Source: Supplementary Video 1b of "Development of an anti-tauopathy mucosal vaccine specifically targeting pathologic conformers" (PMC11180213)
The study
The authors make a recombinant piece of human tau, the repeat domain (TauRD, amino acids 243-368), which can self-assemble into filaments. They fuse it to the bacterial flagellin FlaB as adjuvant, give it intranasally to P301S human tau transgenic mice, and test the antibodies raised.

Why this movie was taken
It is one of a pair of cell-free aggregation assays. Purified TauRD (50 µg in 300 µl PBS) was held overnight at 4 °C with IgG (0.04 mg/ml) purified from pooled serum of P301S mice after ten immunizations; heparin was then added to promote aggregation. By its label and file order, this file is the anti-FlaB-TauRD IgG condition; the partner, 1a, uses IgG from PBS-treated mice. Nothing in the frames confirms this. Single grey panel, apparently transmitted light, with no marker described; EVOS FL Auto 2, 96-well plate. Methods state one image every 3 h for 96 h; the supplement says 3 days. No clock or scale bar; the objects in view are not identified by the paper.

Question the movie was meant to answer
Does material form or change in the well over time when TauRD and heparin are combined with this IgG, and if so, when and where?

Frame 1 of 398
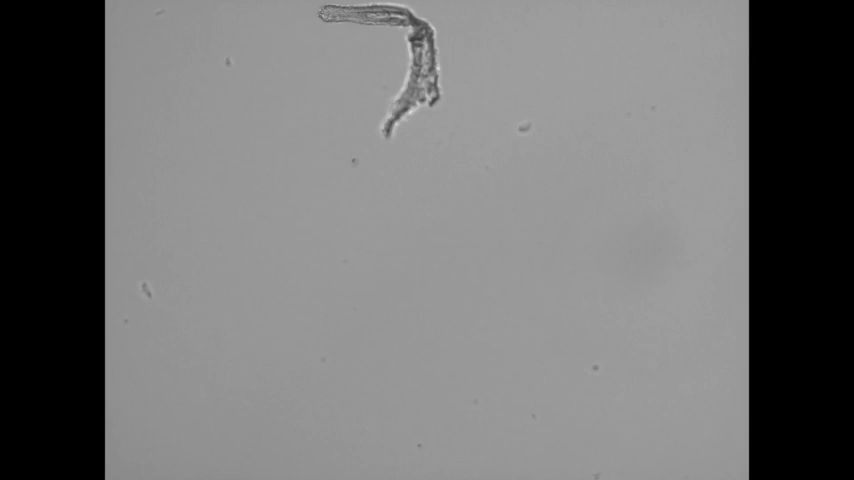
This well holds purified proteins without cells. TauRD is the repeat region that forms the core of tau filaments. It is lysine-rich and largely unfolded in solution, and its positive charges keep the chains apart. In other work, heparin, a polyanion, offsets that charge and lets short motifs such as VQIVYK stack into β-sheets; slow nucleation is followed by faster growth at filament ends. Single filaments are too thin to resolve here, so transmitted light would reveal only bundles, clumps or precipitate.

The IgG, presumably from vaccinated mice, could block monomers, nuclei or growing ends, or could instead cross-link tau into immune complexes. At the stated amounts, I estimate roughly 12 µM TauRD to 0.3 µM IgG, so antibody could not occupy every monomer; strong inhibition would probably require action on scarce nuclei or ends.

In this opening frame most of the solution is optically clear, consistent with TauRD being soluble or in assemblies too small to see. One large, bent, ragged-ended body and scattered specks are already present. No clock shows how long after heparin the frame was taken, so the body could be protein aggregated beforehand or a stray fibre or flake; only later enlargement would count as growth. The test is whether the clear solution gains material, or this body enlarges.

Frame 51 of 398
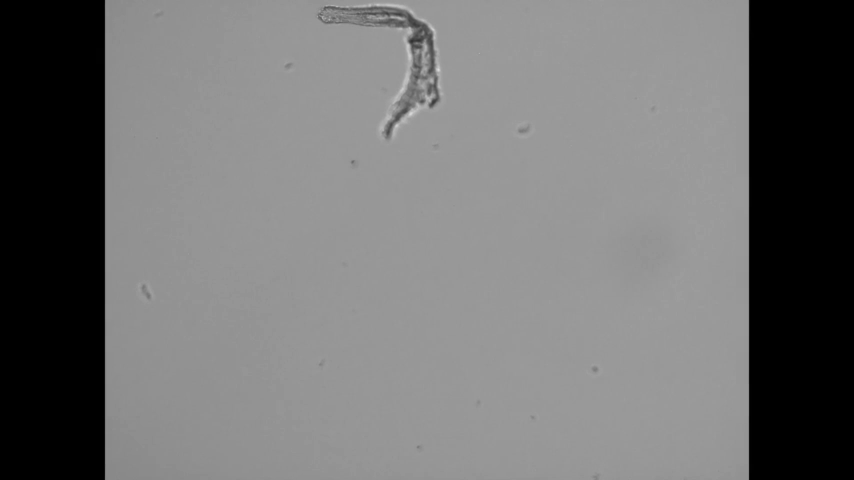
TauRD has not yet built visible aggregates in this part of the well: the solution stays clear, and the large body keeps the same outline, bend and ragged ends, with no new material along its edges. If the images were taken every 3 h, this interval probably covers roughly 9-12 h. That silence fits a nucleation lag, filaments held back by the IgG, or filaments forming but staying too thin and dispersed to see, so it cannot yet be credited to antibody.

A few small specks have moved, vanished or appeared, including a faint one below the large body that then stays put. Single particles drifting or settling explain this better than growth, which should enlarge many of them.

Nor does the IgG visibly precipitate tau. With antigen in such excess, each antibody would probably bind separate tau molecules in small soluble complexes rather than cross-link them into a lattice.

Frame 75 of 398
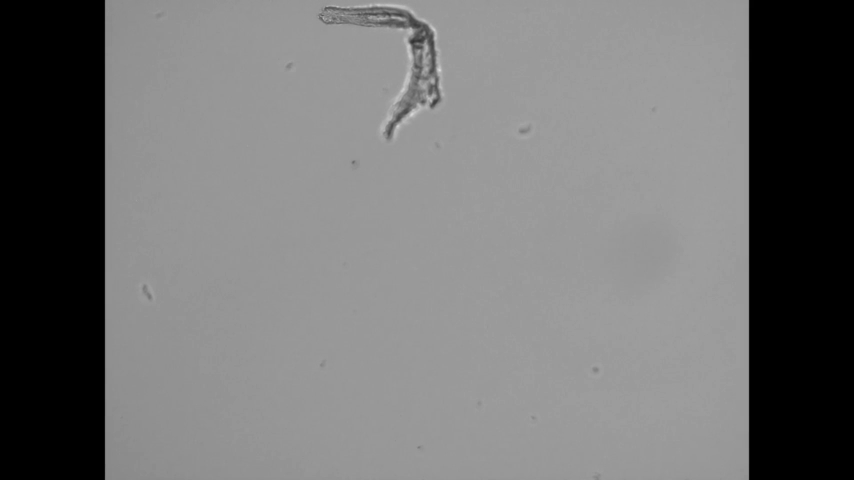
TauRD still forms no visible bundles or precipitate here, about 18 h after the opening frame if each held picture is one 3 h image. The solution between the particles remains clear, and the established specks neither enlarge nor join up. Their tiny common displacement with the large body is drift of the view, and the broad, edgeless shadow that softens slightly is more likely out-of-focus than a protein deposit.

The large body also gains no visible fringe. If it were tau amyloid with active surfaces, it might recruit soluble TauRD, so its inertness weakly favours debris or an assembly that cannot seed.

In other work, heparin took 1-3 days to assemble a similar repeat domain at 37 °C and 100 µM, and assembly failed in the cold or at 200 mM NaCl (PMC5561136). At about 12 µM in PBS, a long lag is therefore still plausible without any antibody effect. An internal disulfide between the two cysteines could also hinder assembly, though studies disagree on how strongly (PMC8387771), and dispersed filaments would still escape detection.

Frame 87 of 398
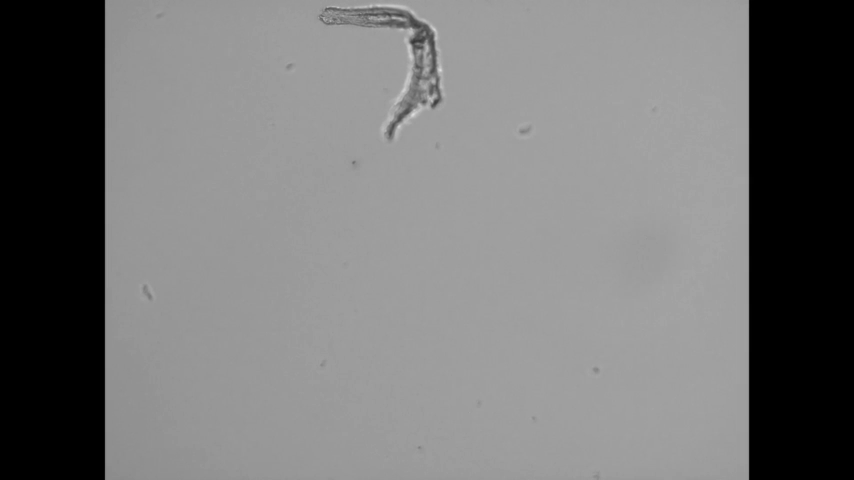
TauRD stays below the threshold for visible assembly: no bundle or precipitate appears in the clear solution, and neither the large body nor the established specks gain material. The slight, even brightening is probably illumination; growing turbidity would usually scatter light and darken the field.

This adds only a little evidence. Each image is held for about twelve frames, so this stretch contains just one new time point, about 21 h after the opening frame at 3 h per image.

It does argue against one other route. In other work, tau and polyanions can condense into liquid droplets under suitable conditions, and micron-sized droplets would appear as round bodies that settle and fuse. None are seen here, although PBS salt may disfavour them anyway: repeat-domain droplets faded as salt rose towards 200 mM NaCl (PMC5561136). A nucleation lag, restraint by IgG, and dispersed filaments too thin to resolve all remain possible.

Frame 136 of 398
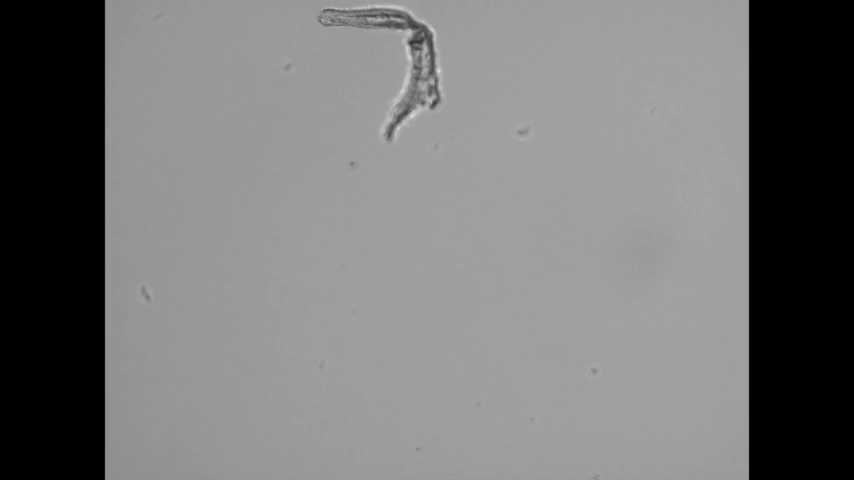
TauRD has still built nothing visible, now about 33 h after the opening frame at 3 h per image. The solution stays clear, and the large body and specks keep their shapes and relative positions; the body's brief thickening midway is a focus lapse, because the specks blur with it and everything then recovers.

That shared focus and fixed spacing suggest these objects have settled on the well floor. This strengthens the negative result: compact clumps about 10 µm across, formed in the solution above, would probably sink through the well within hours and collect here, yet no new ones arrive. Fine or loose filaments would sink far more slowly and could remain suspended unseen.

A nucleation lag remains possible, because heparin needed 1-3 days to assemble a similar repeat domain at a much higher concentration (PMC5561136). Restraint by IgG cannot be separated from that, from poor assembly conditions or from unresolved filaments without the control well.

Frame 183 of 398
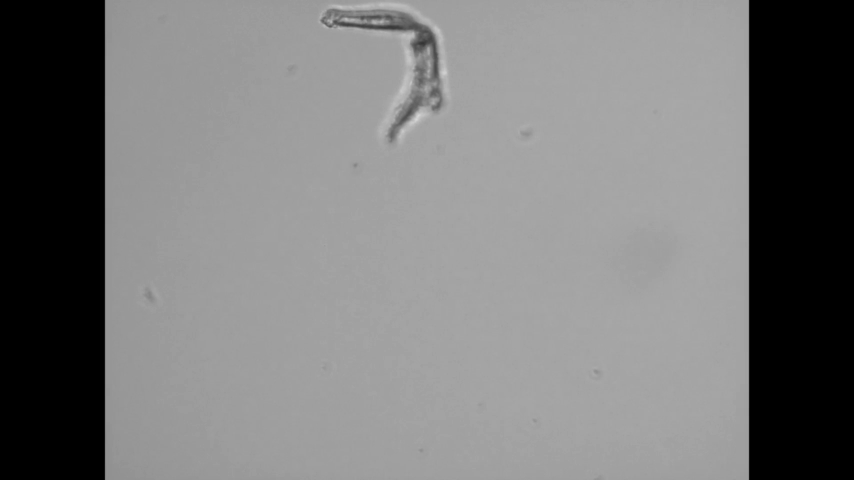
TauRD still assembles nothing large enough to see, about 45 h after the opening frame at 3 h per image. The solution stays clear, and the large body keeps its bend and its branched lower end without gaining bulk.

The faint specks have not dissolved, nor has the IgG dismantled them: they pale together, just as the body blurs and gains a wider halo, so this is a focus shift. The broad shadow's edge becomes clearer as the specks blur, which supports its lying at another depth. From here a new fine clump could be missed, though a large bundle should still show.

If elongation were self-amplifying, through filaments breaking or seeding others, even a few early nuclei might by now have had time to multiply. Scarce IgG might interrupt that cycle by capping ends or coating filament surfaces. Slow clipping of unfolded TauRD by trace serum proteases is another, speculative, explanation, and unseen filaments remain possible.

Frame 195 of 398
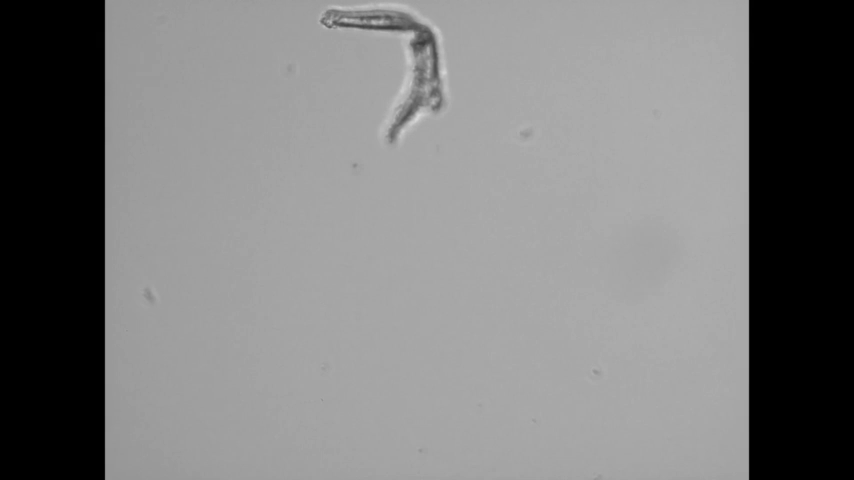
TauRD still forms no visible bundle or precipitate, about 48 h after the opening frame at 3 h per image. The large body gains no material, and the settled specks keep their spacing, with small differences in sharpness that fit a slight refocus. One minute new fleck appears among the specks farthest from the body, but a lone particle more likely settled or came into focus than marks the start of assembly. The broad shadow becomes rounder and a little wider, yet it stays edgeless and out of focus, so it cannot be read as a growing tau cloud.

Heparin dose offers another antibody-independent explanation. In other work, heparin promotes tau assembly best near an optimal ratio, while excess probably spreads tau molecules over separate chains so that they rarely meet. That could keep this well clear as well as IgG blocking nuclei or filament ends would, and unresolved filaments remain possible.

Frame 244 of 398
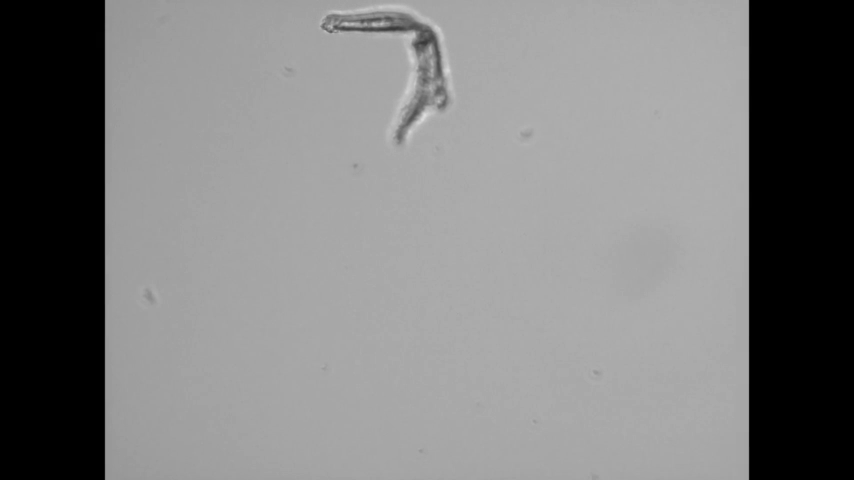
TauRD still builds no visible bundle or precipitate, about 60 h after the opening frame at 3 h per image. What changes is the large body's pose: both arms turn by about 3° while the nearby specks hold their places. The turn comes in two small steps, 3 h apart, with no lengthening or thickening, so the body is being moved passively, probably by fluid motion or plate handling between images, rather than by tau adding to its ends.

The specks may be stuck to the floor, but the body is only loosely held. Its freedom to turn also argues weakly against a stiff filament gel around it, though sparse filaments would offer little resistance.

Loose particles come and go. A small dark one appears near the edge of view in a single image, about 51 h after the opening frame, and is gone from the next, while the minute fleck far from the body is no longer visible. Neither behaves like a growing nucleus. Inhibition by IgG, poor assembly conditions and unresolved filaments remain indistinguishable.

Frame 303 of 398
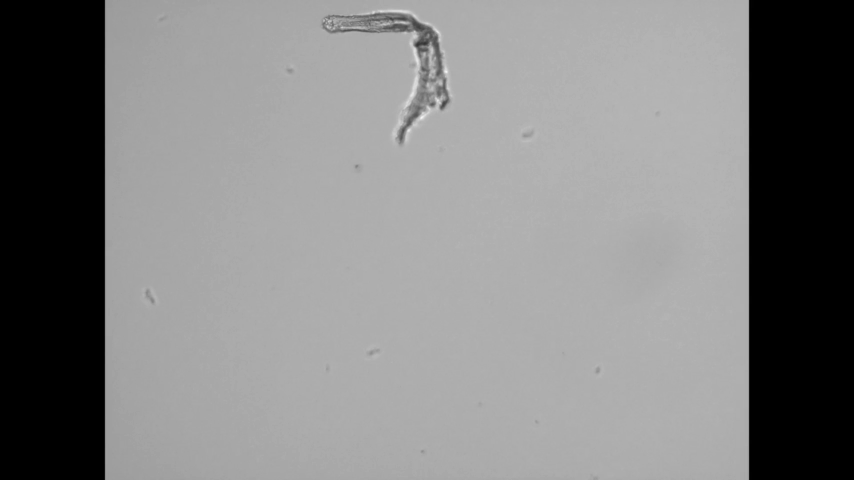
TauRD still builds no bundle, network or widespread precipitate here, about 75 h after the opening frame at 3 h per image. Little changes until the last step, when sharper focus resolves the large body's mottled surface and split lower end. Its edges carry no fringe of filaments, and its sharply focused outline covers the same area as in the opening frame to within about 2%, which is better evidence than the earlier blurred views that this surface is not recruiting visible tau.

One small elongated particle does appear in that same step, in formerly clear solution well below the body. Established specks of similar size stayed detectable through the blur, whereas this one left no trace, so focus alone probably does not explain it. It appears already full-sized, which suggests settling or drifting in rather than growth in place. It could be debris or a small tau clump formed elsewhere; a single arrival cannot decide. Accumulation of similar particles would point towards slow assembly, whereas their absence would still not prove that IgG is inhibiting it.

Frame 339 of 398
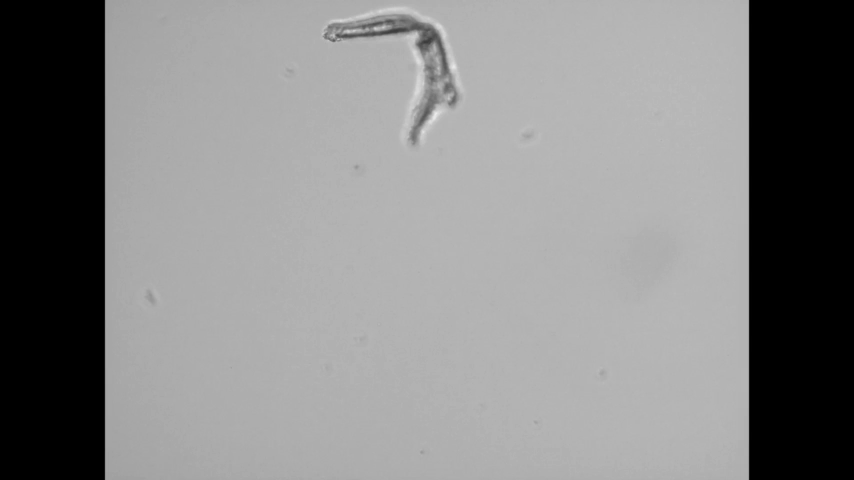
TauRD still builds no visible bundle, network or precipitate, about 84 h after the opening frame at 3 h per image. The elongated particle that arrived last time does not become an aggregation centre. While focus is still sharp, it is replaced by a smaller, fainter speck a short distance away, which then holds its place without growing. It may have rolled and tipped or been swept off; either way it was loose, and no similar particles accumulate. Another particle, near the edge of view, appears and leaves just as briefly. This weakens the idea that its arrival began slow assembly.

Over the last two steps, the large body turns again, by about 2° and then 4° in the same direction as before, both arms together while most specks stay put. Passive movement explains this; its thicker halo in the final image is defocus, which blurs the specks too.

Any filaments present have not visibly tethered these objects. Restraint by IgG, poor assembly conditions and unresolved filaments remain open.

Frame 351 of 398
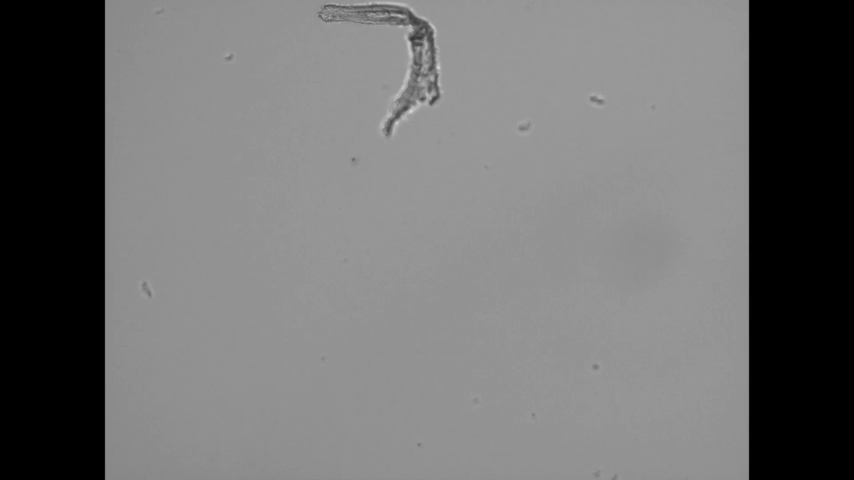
The film probably jumps back in time here, so TauRD is not gaining late material. In a single step the large body reverses its whole turn of about 10° and regains the pose of the opening frame, the slow drift of the view returns to slightly before its opening value, and an upper speck reoccupies the spot it had then. The steady brightening is undone in the same step. A floor-bound body pushed about by fluid would be unlikely to retrace all this between two images, so this picture was most likely taken shortly before the opening frame, not about 87 h after it.

Read that way, the elongated particle lying in clear solution to one side of the body is not a late arrival. It was probably present early and was carried off before the opening frame was taken. It is full-sized, could be debris or a small preformed clump, and shows no growth.

TauRD forms no bundle, network or widespread precipitate in this image either, and the body's mottled, sharply focused arms carry no filament fringe. The dimming belongs to the illumination of that time, not to turbid tau. Restraint by IgG still cannot be separated from poor assembly or unresolved filaments.

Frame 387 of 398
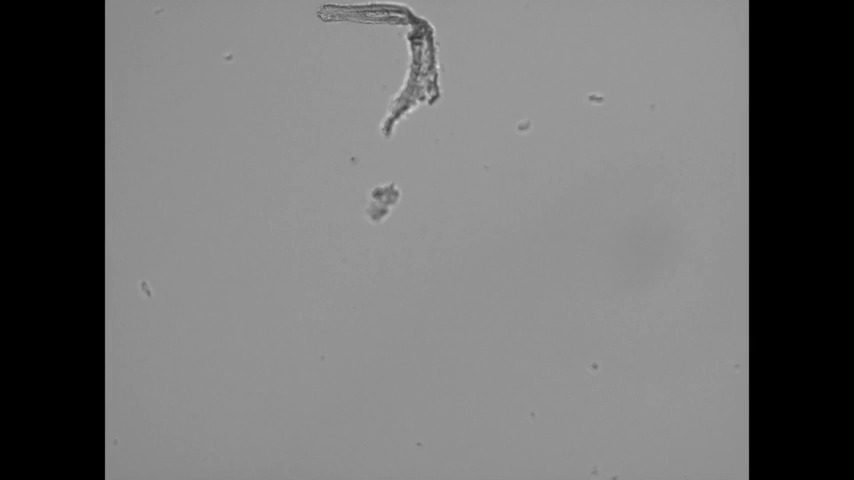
A sizeable clump comes into view, but TauRD has not visibly built it, and it probably belongs to the beginning of the assay. A mottled, two-lobed clump lies beside a settled particle in one image; in the next a clump of similar size, turned, lies below the large body. This is probably one loose object carried between images. Both images still show the large body in its opening pose and the view displaced further back along its drift than in the opening frame, so they appear to predate it.

Drift and particle positions give a likely true order: the clump beside the settled particle first, then below the body, then gone while the elongated particle stays, then that particle at the edge of view, then the opening frame, where it too is absent. With 33 images at 3 h these four would be roughly 0, 3, 6 and 9 h. The well thus loses loose material early instead of gaining it late.

The clump could be a tau or tau-IgG precipitate formed during overnight incubation or on mixing, or dislodged debris; its granular form cannot settle which. Its departure need not mean dissolving, since it was already mobile. Locally no network forms and the large body gains no fringe, but material elsewhere in the well is unseen.

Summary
TauRD filaments should nucleate when heparin offsets the repeat domain's positive charge, then lengthen by adding tau at their ends. IgG could block monomers, nuclei or ends, or cross-link tau into complexes. At roughly 12 µM TauRD to 0.3 µM IgG, strong inhibition would probably require acting on scarce nuclei or ends. The film is 33 still images, matching one every 3 h from 0 to 96 h, but the last four (frames 351-398) appear to be the first. In them the large body's turn of about 10°, the drift of the view and the illumination all return to, or just before, their frame 1 values. The likely true order is frames 375, 387, 351, 363 (about 0-9 h), then 1 to 339 (about 12-96 h). In that order, a two-lobed clump is present early, moves and leaves, and an elongated particle soon follows. The solution then stays largely clear. The large body, present from the first image, slowly turns but gains no visible material; its in-focus area changes by only about 2%. Small particles pass through, as at frames 207 and 303. No local network, droplets or widespread precipitate form.

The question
In this field, no material visibly forms at any time. The clump (frames 375 and 387) and the elongated particle (frames 351-387) are finished objects from roughly the first 9 h, and the specks at frames 207, 303 and 315 are brief visitors. The PBS-IgG partner film looks very different: a large granular sheet with darker pieces fills much of the field. Yet that sheet is already there in its earliest image, its measured area stays within about 1% throughout, and no new material is seen to form beside it. The two wells therefore differ from the first image, and neither film shows aggregation progressing. A difference that arose before imaging, or debris in one field, could explain this as well as IgG inhibition. Unresolved filaments, or aggregates elsewhere, could be missed; replicate wells, whole-well imaging and a no-IgG control are needed.

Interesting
First, the corrected order turns an apparent late aggregation event into an early loss of loose material, probably carried away by fluid motion after loading, though dispersal is possible. I am confident that the last four images are early, because both films jump at frame 351, and fairly confident of their order. Acquisition timestamps would decide.

Second, the early clump could be tau or tau-IgG precipitate from the overnight incubation or from mixing, or debris. Confidence is low. The sheet in the PBS-IgG well is equally unidentified: a preformed protein film, or shed material such as a flake, since one angular piece has a dark central spot that could suggest a cell. Thioflavin staining, labelled anti-mouse IgG and electron microscopy of recovered material would distinguish these.

Third, the large body recruits no visible TauRD, which may say more about assembly conditions than about IgG. In other work, heparin took 1-3 days to assemble a similar repeat domain at 100 µM and 37 °C, and failed at low temperature or 200 mM NaCl (PMC5561136); this well has far less protein, in PBS. Filming buffer alone, adding fluorescent TauRD, and adding preformed filaments with either IgG would test these possibilities.

